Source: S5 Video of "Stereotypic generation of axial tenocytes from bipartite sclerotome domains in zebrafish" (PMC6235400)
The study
The authors ask where the tendon cells (tenocytes) of the zebrafish trunk come from. They use marker staining, cell tracing and live confocal imaging of the sclerotome, a compartment of the somite (the repeated trunk segment), and test the role of Hedgehog signalling.

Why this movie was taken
To follow individual labelled cells over time. The living, anaesthetised embryo is nkx3.1:Gal4; UAS:NTR-mCherry, with no drug treatment described. Red is mCherry, driven by regulatory sequences of the sclerotome gene nkx3.1; the protein persists, so descendants stay red. A few elongated muscle fibres are also red. The grey background appears to be transmitted light. Single panel, side view, dorsal at top. Authors' marks show traced cells: white arrow and yellow arrowhead (dorsal), green arrow (beside the notochord), cyan arrow (ventral); any daughters keep the colour. Solid and open marks separate cell categories. Somite boundaries are V-shaped. Filmed from 25 hours post fertilization for 25 h; z-stacks every 5-10 min; no printed clock. Scale bar 50 µm.

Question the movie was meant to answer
What do the marked cells do over time: do they move, divide or change shape, and where do they and any daughters end up?

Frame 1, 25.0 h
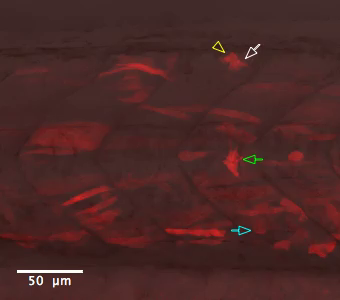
The zebrafish trunk is built from repeated somites, which form mostly muscle plus a small sclerotome compartment. In other work, sclerotome cells leave the somite as mesenchyme, migrate around the notochord and neural tube, and give rise to supporting connective tissue. Tenocytes are the fibroblasts that make and maintain the tendon matrix anchoring muscle fibres at somite boundaries. The notochord and floor plate secrete Hedgehog, which could guide these cells' behaviour. Because mCherry persists after nkx3.1-driven expression, it reports lineage history rather than current gene activity, so this movie can test whether individual sclerotome cells migrate, divide and become tenocytes.

At 25 h the V-shaped boundaries are already in place and labelling is patchy, which helps in following single cells. The traced cells are at different levels: a compact, irregular dorsal cluster carries two marks, so it is either two touching cells or one about to divide; a cell beside the notochord has pointed protrusions, suggesting a motile mesenchymal cell; and a dim ventral cell lies near other labelled ventral cells. The long, smooth labelled profiles spanning somites are probably muscle fibres. A single frame cannot show movement, and none of the traced cells yet has an obvious tenocyte shape along a boundary.

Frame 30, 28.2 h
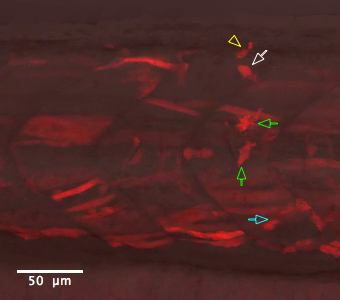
The sclerotome-derived cell beside the notochord resolves into two cells that spread apart along the dorsoventral axis. It carries one mark at 25.0 h and two of the same colour by 25.2 h. It is spiky throughout those few minutes and never rounds, so its division was probably finished, or nearly so, when filming began. The upper cell first sends beaded, branched processes dorsally, then its body follows, ending roughly 25 µm above the starting point, mostly by 27.1 h. It stays near a labelled fibre, bristling with short protrusions. Its sister remains beside the notochord, slimmer and smoother. This fits actin-driven mesenchymal migration, with the sisters behaving differently; what guides the upper one is not shown.

The dorsal cluster also resolves into two cells, again without rounding: one moves toward the dorsal edge of the trunk while the other stays below. The ventral traced cell remains single, with little movement beyond the embryo's drift.

An unmarked round cell at notochord level, posterior to the green pair, stretches along the body axis into a smooth, dim profile, as expected of a forming muscle fibre. No traced cell yet looks like a mature tenocyte.

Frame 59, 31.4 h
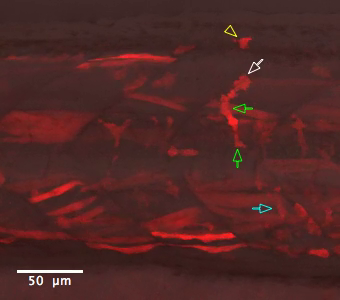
The sclerotome-derived cells above the notochord string out into a chain whose upper part follows a somite boundary. The white-marked cell, roughly 10 µm from the dorsal arm of that boundary at 28.2 h, shifts about 8 µm ventrally between 28.7 and 29.3 h and comes to overlie it. The upper green cell first remains bushy, then from about 29.8 h commits to a process reaching dorsally. Fine labelled beads appear in the remaining gap by 30.8 h, and by 31.4 h an oblique, continuous strand runs along the boundary line. This may be contact between cells using the boundary matrix as a track, though the match is in projection and overlap in depth could look the same.

The lower green sister did not stay put: it sends out branches, then narrows and draws its lower end roughly 10 µm dorsally, so both sisters climb. The yellow-marked cell stays single, compacts, and by about 30 h lies outside the dorsal limit of the somite. The ventral mark now points to a dim, slender profile; whether that cell moved is uncertain.

Unmarked cells in neighbouring segments are also branched or stretched dorsoventrally, suggesting a shared behaviour. The unmarked cell that had been stretching is now a smooth profile about 50 µm long, which strengthens a muscle-fibre reading. A separate dumbbell-shaped cell at notochord level keeps its length.

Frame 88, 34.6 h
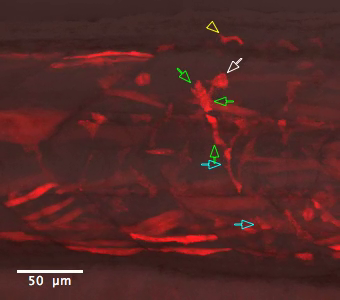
Two traced sclerotome lineages divide. The ventral cell's dim, slender body rounds up at 31.8-31.9 h, as expected for mitosis, and two marked cells are present by about 32.0 h. The daughters then behave differently. The ventral one settles a few micrometres lower and hardly moves, while its sister shifts slightly dorsally, lingers until about 33 h, then stretches out and climbs roughly 25 µm. By 34.6 h its thin leading process lies beside the lower green cell near the notochord. This resembles the green lineage earlier: two sisters, one of which climbs. A guidance cue could explain this, but none is visible.

The upper green cell's broad link to the white cell thins to a strand, so any contact was not stable. It fans out branched processes until 34.1 h, abruptly rounds at 34.3-34.4 h, and is two abutting, marked bodies by 34.5 h: a clear mitosis, although this cell had just been strongly protrusive. The white cell rounds, while the yellow-marked cell elongates along the dorsal edge. In the next segment an unmarked branched cell becomes compact at 33.9 h and then looks two-lobed, suggesting another division. No traced cell yet shows a clear tenocyte shape.

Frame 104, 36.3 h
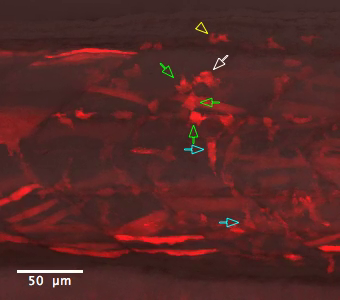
The sclerotome lineages are still climbing, by pulling up their rear ends. The lowest green cell withdraws its roughly 20 µm lower extension by 34.9 h, then stays compact near the dorsal side of the notochord, bristling with short protrusions. The dorsal cyan daughter behaves similarly: its front broadens, its tail tapers and it rises about 10 µm, mostly by 35.1 h. Fast shortening followed by a pause fits rear detachment and actomyosin contraction, though neither is visualised here.

The upper green pair separates into two branched cells, strengthening the case for division and giving three marked descendants of the notochord-side cell. The white cell re-spreads with no second mark, so its rounding did not visibly lead to division. The ventral cyan sister stays put.

Among unmarked neighbours, the two-lobed cell resolves into two bodies, supporting the suspected division, and a rounded dorsal cell is replaced by two irregular ones, probably another. Protrusive mesenchymal shapes persist, without clear tenocyte morphology.

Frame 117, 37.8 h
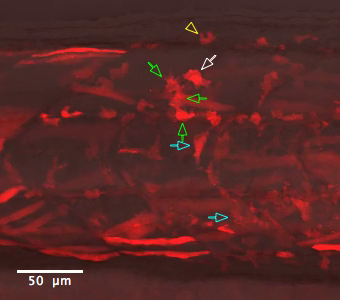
The climbing cyan daughter changes how it advances: it fans out a broad front toward the notochord-side green cell while its tail shortens by roughly 6 µm, the tail change coming mostly after 37.1 h. Once embryo drift is allowed for, its front gains only a few micrometres, so this is mainly the rear catching up. A wide, probably actin-rich front and a contracting rear suit a polarised mesenchymal cell, and what slows the front is not shown.

The three green descendants have largely settled dorsal to the notochord. They keep extending and withdrawing short processes without travelling, as if probing their surroundings. The white cell draws in the arm it held toward them and is compact by 37.1 h, yet stays single. The yellow-marked cell also shortens in place, and the dim ventral cyan sister shows no clear movement.

An unmarked neighbour of the lowest green cell rounds at 37.6 h and looks lobed at 37.8 h, possibly dividing. Marked cells still lack a clear tenocyte shape.

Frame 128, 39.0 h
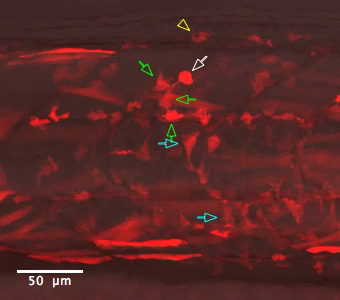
The white-marked sclerotome cell probably enters mitosis. It first re-spreads, with a pointed arm reaching ventrally by 38.8 h, then by 39.0 h becomes a smooth sphere about 11 µm across. Such abrupt rounding fits adhesion loss and cortical actomyosin tension before division. A fine strand still runs toward the green cells, perhaps a retraction fibre. Because its earlier rounding gave no visible daughters, a second body is needed as proof.

Unmarked neighbours suggest proliferation continues: a spindly cell beside the climbing cyan daughter becomes oval at 39.0 h, and near the ventral cyan sister a cell rounds at 38.4 h, appears as two bodies at 38.5 h, then re-spreads.

The climbing cyan daughter makes no clear dorsal progress. Its front stays broad while its rear draws into a thin tail meeting or overlapping a cell below, possibly a lingering attachment. The green cells remain in place with short, changing processes, and none of the marked cells shows clear tenocyte morphology.

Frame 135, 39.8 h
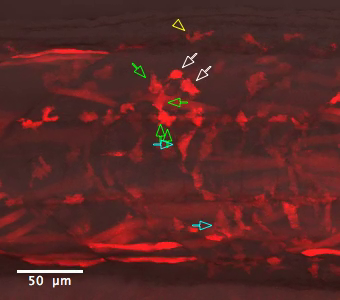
The sclerotome lineages go through a burst of division. The white-marked cell's rounding was mitotic: its sphere becomes two abutting bodies by 39.1 h, whose centres move from about 9 to 14 µm apart by 39.8 h. The lower daughter regains a ragged, protrusive edge by 39.2 h, while its sister stays more compact, so re-spreading is uneven.

The lowest green cell follows, withdrawing its processes, rounding at 39.3 h and appearing as two touching, marked bodies at 39.5 h that soon roughen. The notochord-side founder now has four marked descendants. The quick return of protrusions fits renewed adhesion and actin assembly after cytokinesis.

The unmarked oval neighbour of the climbing cyan daughter also divides, splitting dorsoventrally at 39.2 h before dimming and stretching out. Another ventral cell rounds at 39.5 h and then lengthens, but two daughters are not clear.

The climbing cyan daughter makes no clear progress beyond drift and keeps its thin tail. Proliferation is still expanding these lineages, without clear tenocyte morphology.

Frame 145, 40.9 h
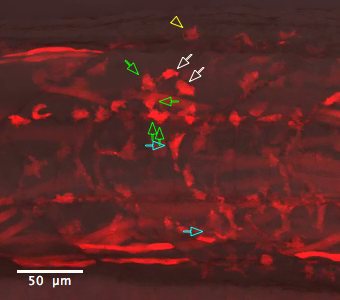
The newly divided sclerotome cells leave mitosis and re-spread without migrating further. The upper white daughter, the slower sister, catches up: from 40.0 h it lengthens and sends a thin process toward the uppermost green cell, still there at 40.9 h, probably renewed actin-driven probing or contact. Its sister becomes blockier in place. The youngest green daughters still abut, but spread along the body axis, just dorsal to the notochord.

The climbing cyan daughter gains no ground beyond embryo drift and keeps its narrow tail, so its arrest has now lasted hours. The ventral cyan mark shifts a few micrometres ventrally, but overlapping dim cells make real movement uncertain.

The yellow-marked cell, stretched until 40.6 h, contracts from about 20 to 11 µm by 40.9 h. This could be mitotic rounding or simple retraction, as it has shortened before without dividing. An unmarked far-ventral cell becomes nearly spherical, possibly entering mitosis. No marked cell shows clear tenocyte morphology.

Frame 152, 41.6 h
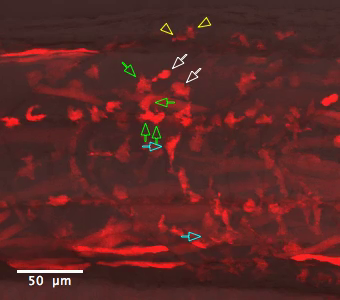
The yellow-marked sclerotome cell at the dorsal edge divides, so its contraction by 40.9 h was mitotic rounding rather than simple retraction. It is a small sphere at 41.1 h and two marked bodies by 41.3 h. By 41.6 h these are about 9 µm apart and already unequal in shape: one daughter flattens along the body axis while its sister stays more upright. Rapid re-spreading after cytokinesis fits the other lineages.

The youngest green daughters separate slightly, spreading in opposite directions along the body axis without clear migration. The upper white daughter rounds its body but keeps a narrow process toward the uppermost green cell. Neither cyan daughter moves clearly beyond drift, and the climbing one keeps its thin tail.

Among unmarked cells, the far-ventral sphere becomes ragged again without resolvable daughters. A smooth cell dorsal to the notochord, in a neighbouring segment, becomes compact by 41.5 h and two-lobed by 41.6 h, probably dividing, and a ventral cell rounds up. Clear tenocyte morphology is still absent.

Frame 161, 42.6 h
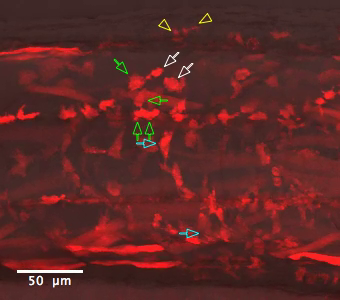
Proliferation moves to unmarked sclerotome-derived cells in a neighbouring segment, while the traced lineages reshape largely in place. Three of these cells complete mitosis at different levels of the trunk. The ventral cell that had rounded is two stacked bodies at 41.7 h. A branched dorsal cell pulls in its processes by 42.1 h, is spherical at 42.2 h and is two obliquely stacked bodies by 42.3 h; the lower daughter then sends a process ventrally. In the dorsoventral chain beside the notochord, the lower spindly cell retracts into a sphere at 42.3-42.5 h, and two abutting bodies, stacked dorsoventrally, replace it by 42.6 h. Rounding, cleavage and re-spreading thus look the same dorsally, ventrally and beside the notochord. The two-lobed cell suspected of dividing at 41.6 h resolves into two separate bodies, supporting that reading.

One yellow-marked daughter extends a thin process along the dorsal edge from about 42.2 h, so its post-mitotic re-spreading is becoming polarised. The climbing cyan daughter draws its broad front into a more oval body yet keeps its tail, suggesting reduced protrusion with a persistent rear attachment. The third green cell, just above the youngest pair, becomes more compact, while the white cells barely move beyond drift. No marked cell shows clear tenocyte morphology.

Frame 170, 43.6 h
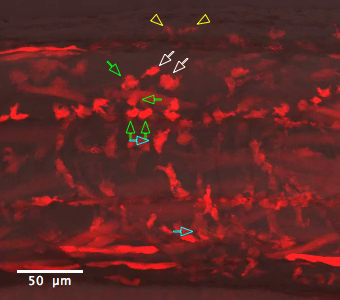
The climbing cyan daughter of the sclerotome lineage finally lets go at its rear. Its thin tail parts from the cell below around 43.1 h and shortens, leaving a gap of roughly 10 µm by 43.6 h, while a short arm points dorsally. This fits loss of adhesion followed by actomyosin contraction. The body gains no more than a couple of micrometres beyond drift, so the tail alone was probably not what held it back. The cell below keeps its length and forms a forked upper end.

In the neighbouring segment, division continues. A dorsal unmarked cell is a smooth sphere from 42.7 to 43.0 h and two stacked bodies by 43.1 h. In the chain beside the notochord, the upper cell shortens to a smooth oval by 43.0-43.1 h and is constricted into two bodies by 43.2 h, so it probably divided too, soon after the cell below it. The daughters of that lower cell lose their rounded shape, and all rejoin one elongated dorsoventral chain.

The youngest green daughters, still touching at 43.5 h, have a clear gap between them by 43.6 h. The yellow-marked daughters spread a few micrometres apart along the dorsal edge. The white cells hold position. Clear tenocyte morphology remains absent among the marked cells.

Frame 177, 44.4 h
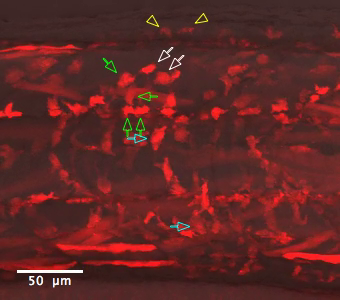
Division continues among unmarked sclerotome-derived cells dorsal to the notochord, while the traced cells change shape without travelling. In the segment next to the green cells, an irregular cell rounds into a smooth sphere at 43.9 h, is ragged again by 44.2 h, and by 44.4 h looks like two bodies stacked dorsoventrally, so it probably divided. On the opposite side of the green cells, another pulls in its processes and is spherical at 44.2 h, probably entering mitosis, but no daughters are visible yet.

The lower white daughter pushes out a blunt arm, roughly 8 µm long, from about 43.9 h, resuming protrusion after its long pause. The third green cell curves a process ventrally to meet or overlap one of the youngest daughters. Those daughters abut again, so the gap at 43.6 h was not a lasting separation.

The climbing cyan daughter stays put beyond drift; the cell below exchanges its fork for a single dorsal tip. No marked cell shows clear tenocyte morphology.

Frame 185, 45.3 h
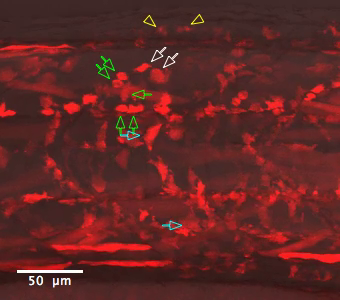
The uppermost green cell of the notochord-side sclerotome lineage divides, giving the founder five marked descendants. It is still ragged at 44.9 h, becomes a smooth sphere about 9-10 µm across at 45.0-45.2 h, and is two abutting, marked bodies by 45.3 h, so rounding to separation takes under half an hour. This matches the earlier mitoses: loss of protrusions, probably through cortical actomyosin tension, then cleavage.

Unmarked cells join in. In a neighbouring segment, one dorsal to the notochord rounds at 44.7-44.8 h and is two side-by-side bodies at 44.9 h, and a second nearby is a sphere at 45.2 h and a pair at 45.3 h. At notochord level, in the segment next to the green cells, an elongated cell draws into an oval at 44.8 h, is spherical at 44.9 h and is two bodies stacked dorsoventrally at 45.0 h. The upper daughter re-extends within minutes into a slender dorsal process, so the pair soon resembles one stretched cell again; only the brief rounded stage reveals the division.

The lower white daughter withdraws its blunt arm by 44.7 h, so that protrusion was exploratory. The climbing cyan daughter becomes wedge-shaped with a pointed rear but makes no clear progress. Clear tenocyte morphology is still absent.

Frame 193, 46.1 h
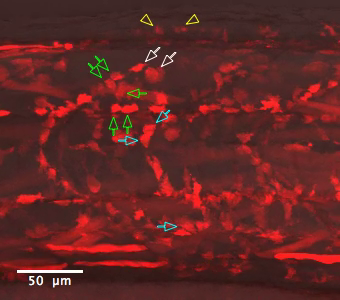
The climbing cyan daughter of the ventral sclerotome lineage divides, giving the founder three marked descendants. Still wedge-shaped at 45.6 h, it draws in its pointed ends, is a smooth oval about 11 µm long by 45.8 h, and is two marked bodies stacked obliquely dorsoventrally by 46.0 h. By 46.1 h both are already angular, and the lower has regained a ventral point. Fast rounding, cleavage and re-spreading match the other lineages, so this cell's halted migration did not mean it had stopped cycling.

The uppermost green daughters re-spread by 45.6 h: one lengthens along the body axis while its sister stays more compact, and neither travels far. An unmarked sphere dorsal to the notochord becomes lobed at 45.6 h, then bridges a curved chain of neighbours by 45.7 h. It probably divided, with its daughters re-spreading into that chain.

The other traced cells hold position beyond drift, and clear tenocyte morphology is still absent.

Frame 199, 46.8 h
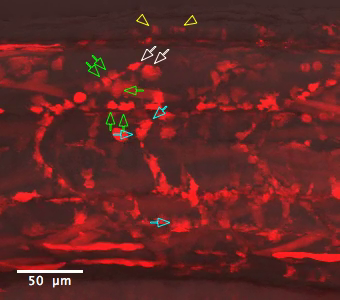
Unmarked sclerotome-derived cells now divide at several levels of the trunk, while the new cyan daughters keep re-spreading. In a neighbouring segment, a dorsal cell is a smooth sphere by 46.6-46.7 h and two round bodies about 9 µm apart at 46.8 h. Near the ventral side of the notochord, a teardrop-shaped cell draws up into a sphere by 46.6 h, and two bodies stacked dorsoventrally replace it by 46.8 h. The cell at the dorsal end of the curved chain stays blocky until 46.7 h, then is abruptly spherical, about 10 µm across. It is probably entering mitosis, and so may be the cell beside the cyan pair, which becomes oval.

The lower cyan daughter extends its ventral point into a thin strand toward the cell below by 46.5 h, drawn out and beaded at 46.8 h. This probably reflects renewed probing or contact across the gap its mother left, without clear migration.

Green, white and yellow descendants largely hold position. Clear tenocyte morphology remains absent.

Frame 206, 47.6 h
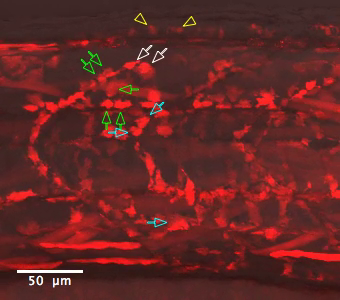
The rounded cell at the dorsal end of the curved sclerotome chain was mitotic: it is still a sphere at 46.9 h, two obliquely aligned bodies by 47.0 h, and by 47.2 h its daughters have flattened into an almost continuous strand with their neighbours. Such rapid re-spreading fits renewed adhesion and protrusion after cytokinesis, and it adds cells to the chain without anyone migrating far. The oval cell beside the cyan pair loses its smooth outline by 47.2 h and looks irregular and lobed, so it may also have divided, though the overlying mark hides part of it.

The lower cyan daughter gives up its ventral strand. By 47.5-47.6 h its body is rounder and a gap separates it from the bead left near the cell below, so any contact was short-lived. The uppermost green daughters stretch toward the tapered upper white cell, forming a nearly continuous line; overlap in depth could look similar. Other traced cells barely move beyond drift, and clear tenocyte morphology is still absent.

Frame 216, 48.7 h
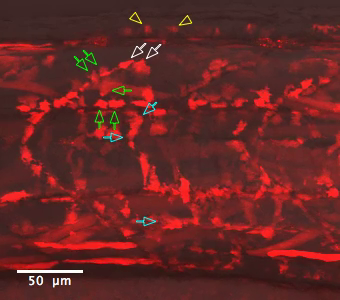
The lower cyan daughter of the ventral sclerotome lineage reaches ventrally again and rebuilds the link it had just given up. Rounded and separated from the bead below at 47.6 h, it lengthens from about 47.9 h, has a distinct ventral tail by 48.1-48.3 h, and by 48.7 h has moved about 4-5 µm ventrally beyond drift. Its sister stays at its level and stretches upright, so with the cell below they now form a nearly continuous dorsoventral chain beside the notochord. This fits renewed actin-driven protrusion and perhaps contact, although cells overlapping in depth could look the same. The direction is notable: the mother climbed dorsally, whereas this daughter now helps fill the gap behind it.

The youngest green daughters stay blocky and side by side, and the uppermost green cells keep their line to the white pair. The yellow daughters hold position. No traced cell gains a mark, so none visibly divides here, and clear tenocyte morphology remains absent.

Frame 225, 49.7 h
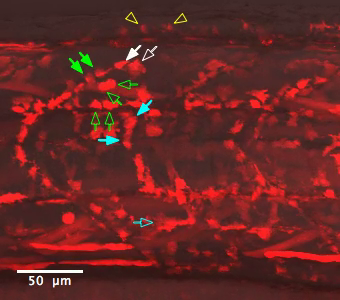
The traced sclerotome lineages end in different places, and position separates their descendants better than shape. The authors' marks now turn solid on both uppermost green cells, the upper white cell and both upper cyan cells. These lie in slanting chains that overlie, in projection, the V-shaped somite boundaries: the green and white cells along the dorsal arm of one, the cyan pair near the apex of the next. Solid therefore probably means tenocyte, as in a companion movie by the same authors, although no tendon marker is shown here. In other work tenocytes align along these boundaries and send projections laterally between the muscle blocks by 36-48 h [PMC6345564], in depth, so a side view shows little of that shape. Open marks remain on the green cells just dorsal to the notochord, the other white cell, the ventral cyan sister and both yellow cells, so the green, white and cyan founders each yield both categories. The yellow pair lies beyond the dorsal limit of the somite, where sclerotome is known to supply fin mesenchyme [PMC12425304].

Division continues: the third green cell brightens, becomes a smooth oval by 49.4 h and is a marked, lobed pair at 49.7 h, giving that founder six descendants. The spindly cell below the cyan pair rounds at 49.2 h, splits dorsoventrally by 49.4 h, then re-elongates within the chain, adding cells without migration. A far-ventral cell is spherical, probably entering mitosis.

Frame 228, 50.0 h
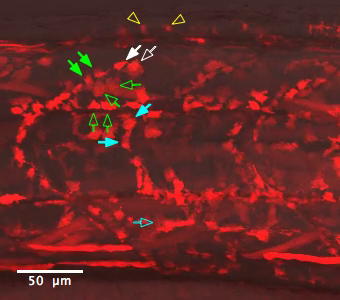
The sclerotome lineages finish the recording with cells still leaving mitosis within largely settled territories. The newest green pair flattens: its compact, bright bodies are broader and dimmer by 49.8 h and stay so, as expected when re-spreading cells thin and put less mCherry in the light path. The far-ventral sphere becomes two ragged, obliquely stacked bodies at 49.8 h, then a drawn-out profile by 49.9 h. It probably divided; this quick re-spreading argues against fragmentation by cell death. Near the ventral end of the chain below the cyan pair, an unmarked cell pulls its slender dorsal process into a rounded body by 49.9 h, either simple retraction or approaching mitosis.

Solid-marked cells keep their places in the slanting chains. Four traced founders have yielded thirteen marked descendants, five of them solid-marked, probably tenocytes. Individual sclerotome cells thus produce sisters with different destinations, although tendon identity and Hedgehog's role are not tested here.

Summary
Sclerotome cells leave their starting positions as protrusive mesenchymal cells, then multiply and settle into connective-tissue positions. Persistent mCherry reports nkx3.1 lineage history, which lets individual cells be followed. The notochord-side (green) cell resolved into two by 25.2 h without visible rounding, so its division was probably finished as filming began; both cells climbed dorsally until about 35 h, the upper one dividing at 34.5 h. The ventral (cyan) cell divided at about 32.0 h. One daughter stayed, while the other climbed to the notochord and slowed after about 37 h. The dorsal cluster resolved into a white-marked cell, which moved ventrally onto a somite boundary by about 30 h, and a yellow-marked cell, which moved beyond the dorsal limit of the somite.

Division then continued with little travel: white at 39.1 h, green at 39.5, 45.3 and 49.7 h, yellow at 41.3 h, and cyan at 46.0 h. In these later divisions cells withdrew their processes, rounded, split and re-spread, as expected if adhesion and the actin cortex are remodelled for mitosis; many unmarked cells did the same. By 50 h, labelled cells formed slanting chains repeated along the trunk, overlying the somite boundaries in projection. This would place probable tenocytes where muscle fibres anchor.

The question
The movie answers the behavioural part clearly: all four founders moved or had moving descendants, changed shape and divided, giving thirteen marked cells. Compare 25.0 h with 37.8 h for migration, 28.2 h with 31.4 h for arrival at the boundary, and 42.6 h with 46.1 h for later divisions within settled groups. At 50.0 h, two of six green, one of two white and two of three cyan descendants carry solid marks in the slanting chains. The others lie dorsal to the notochord, beside the chain, ventrally or, for both yellow cells, at the dorsal edge, where sclerotome is known to supply fin mesenchyme [PMC12425304]. Fate is answered only partly. Solid marks probably mean tenocyte, but position and the authors' marks are the evidence, without a tendon marker. Hedgehog is not tested.

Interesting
1. Sisters can diverge late. The white division at 39.1 h yields one solid-marked and one open-marked cell, while the last cyan pair and uppermost green pair match. Local position, such as contact with the boundary, rather than ancestry alone, may set fate. I am moderately confident of the pattern, less so of the cause. Photoconvert single sisters, follow a tendon reporter, and ablate or displace one.

2. Cells kept dividing after migration stopped, and their daughters re-spread within the chains. Local proliferation may therefore populate boundaries; in other work tendon progenitors along them nearly double between 24 and 36 h [PMC6345564]. I am confident that divisions occur there, but not that they are needed. Block the cell cycle after about 38 h and count boundary cells.

3. The lower cyan daughter extended ventrally at 47.9-48.7 h, toward the cell below and opposite to its mother's climb. Cells may sense gaps and adjust their spacing. This is tentative: it is one case, and overlap in depth could mimic contact. Laser-ablate one chain cell and track its neighbours' protrusions in three dimensions with a membrane label.

